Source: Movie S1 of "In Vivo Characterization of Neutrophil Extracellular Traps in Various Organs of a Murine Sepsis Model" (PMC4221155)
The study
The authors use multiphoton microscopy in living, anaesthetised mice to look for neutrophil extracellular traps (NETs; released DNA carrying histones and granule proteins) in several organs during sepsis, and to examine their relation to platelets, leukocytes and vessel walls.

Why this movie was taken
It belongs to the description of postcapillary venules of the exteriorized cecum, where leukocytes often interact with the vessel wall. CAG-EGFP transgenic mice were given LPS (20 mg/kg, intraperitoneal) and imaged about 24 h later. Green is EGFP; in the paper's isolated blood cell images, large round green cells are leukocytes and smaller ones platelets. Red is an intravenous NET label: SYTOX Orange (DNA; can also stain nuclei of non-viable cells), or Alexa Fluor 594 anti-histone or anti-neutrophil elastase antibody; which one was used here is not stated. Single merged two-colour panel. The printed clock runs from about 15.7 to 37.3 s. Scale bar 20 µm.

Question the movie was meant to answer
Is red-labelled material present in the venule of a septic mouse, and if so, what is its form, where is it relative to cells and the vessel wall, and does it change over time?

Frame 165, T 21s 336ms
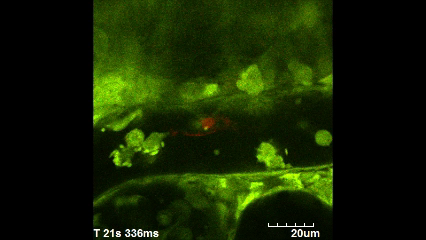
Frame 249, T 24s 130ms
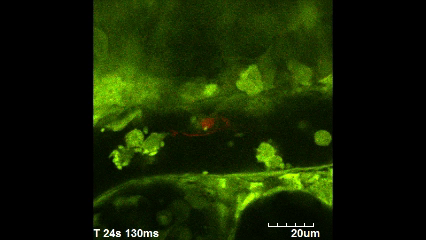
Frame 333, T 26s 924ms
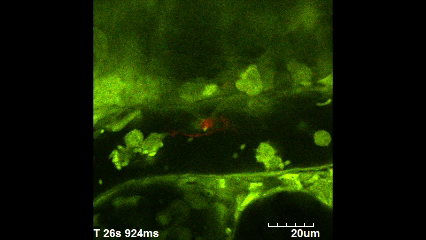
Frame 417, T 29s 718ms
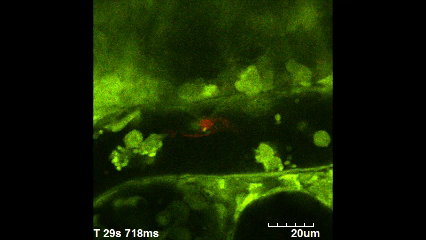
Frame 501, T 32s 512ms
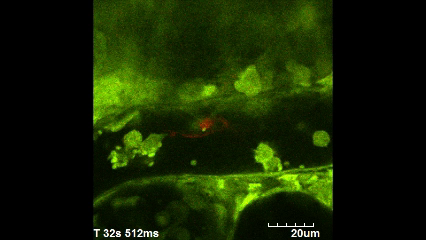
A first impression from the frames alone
Platelet-sized particles appear outside the venule for a few seconds, suggesting a neighbouring capillary that perfuses intermittently. Seen: bright platelet-sized EGFP particles lie in the seam beside the dark space at 24.9, 25.7, 26.9 and 27.4 s, at slightly different positions. I see none there in the earlier or later sheet frames. The notes describe traffic only inside the venule. Inference: a small capillary runs between the putative adipocytes and carried a short burst of platelets. Known: capillary flow often becomes intermittent in sepsis. Alternatives are one slowly moving cell fragment, or an interstitial platelet drifting through the plane.

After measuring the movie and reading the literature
Two platelet-like bodies crawl through a likely capillary
Beside a gut vein of one septic mouse, two roughly platelet-sized green bodies passed about two seconds apart, slowly and along nearly the same narrow path in the tissue, which is probably an ordinary small vessel; the film cannot tell whether its flow switches on and off.

What cannot be tested here comes first: there is no plasma tracer, endothelial or platelet label, or control mouse, so a lumen, the identity of the particles, on/off perfusion and a link to sepsis can only be inferred.

Outside the venule, two large dark spaces are separated by a thin green seam. The first reader saw platelet-sized particles there on four sheet frames. The observation holds and is cleaner than described. Among 86 distinct images 0.254 s apart, two bodies, not one, enter at the bottom edge and move up the seam towards the venule: the first from 24.6 to 26.2 s, the second from 26.7 to about 28.4 s. A kymograph shows two oblique streaks and nothing evident before, after or on neighbouring lines. Peaks are far above seam noise and green rather than red. The first matches moving bodies in the venule in area; the second is slightly larger than 90% of them. Each slows and speeds up again, between 0.6 and 20 µm/s, at different places. A single creeping body is refuted.

Through its middle the path follows a dark valley between two green ridges 5-6 µm apart, there before and after. At both ends it departs from the valley's minimum. A microvessel carrying two EGFP platelets is the best explanation, at about 80%. Two stills in the paper showing platelet-sized bodies just outside a venule are in keeping with it (Fig. 1A-iv, 4-ii).

Intermittent perfusion is not supported. Plasma and erythrocytes are invisible, so intervals without platelets are not intervals without flow. Two random transits in an 18.8 s window would lie this close about one time in five. Fast platelets could pass between scans. Variance along the path exceeded like-brightness tissue at two of twelve points and is inconclusive. Some of the slowing may be motion out of the plane.

None of five other movies shows such a transit; only two of them were fairly testable.

The passages read in the source paper do not mention these bodies. They report slowed, heterogeneous, to-and-fro flow in cecal venules of LPS mice (Fig. 6B). Stopped and intermittent capillaries in sepsis are well known (PMC3224481), and stalling after LPS has been measured with controls in mouse brain (PMC11249390). What remains is a real but minor sighting: slow passage of two platelet-like bodies through one probable microvessel.

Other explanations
1. One immobile or creeping body: rejected. Body 1 leaves at the top; body 2 enters at the bottom at 26.67 s with a different area.
2. Noise, compression, drift or red bleed-through: rejected by contrast, static tissue and colour.
3. Interstitial platelets or fragments carried by tissue fluid: ~10%. Against: nearly the same path twice and up to 20 µm/s, faster than interstitial seepage (established knowledge). For: no lumen marker; path departs from the valley at its ends.
4. Initial lymphatic or perivascular cleft: ~8%. For: slow, pausing movement. Against: platelets are scarce in lymph (established knowledge).
5. Continuous but sparse capillary flow with chance clustering: fits as well as on/off perfusion; chance 0.21.
6. Oblique passage through the plane: probably part of the truth, since both dim at the top; some of the slowing may be motion in z.

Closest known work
Nearest: PMC3224481 (opened), review; sepsis raises the number of capillaries with stopped or intermittent flow beside well-perfused ones. Same phenomenon as the one proposed, shown there across many studies and with comparison groups.
PMC11249390 (opened): intraperitoneal LPS gives mice more and longer capillary stalls than saline. Same stimulus; differs in organ (brain) and method (OCT), and has controls.
PMC4221155 (source, opened): heterogeneous, to-and-fro flow in cecal venules of LPS mice; no cecal capillary data found.
PMC8087980 (opened): resting rat muscle; counts capillaries stopped for 10 s or more as non-flowing.
PMC10495839 (not opened, abstract): stalling scored by two-photon imaging.
Left as new: only the sighting of two slow transits in one cecal seam.

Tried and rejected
Erythrocyte passage as extra frame-to-frame variance along the path in quiet periods: 9 of 12 values lie within the 10-90% range of tissue of like brightness; two exceed it (8.0 vs 5.7 at y=216 before; 5.7 vs 5.5 at y=235 after) and one (9.2, y=210 before) has no brightness-matched reference. This could be flow or edge jitter; the test had no erythrocyte positive control and is inconclusive. Breathing rhythm in tissue motion: weak peaks at 0.05, 0.21, 0.48 Hz, none dominant, so the ~1.8 s between the two slow phases is not linked to breathing. Further particles elsewhere in the tissue: none convincing. A bright patch in Movie S2 tissue is a focus change in its first images. S6 lower-left signal is steady flow in another vessel, and shows the residual method detects platelets.

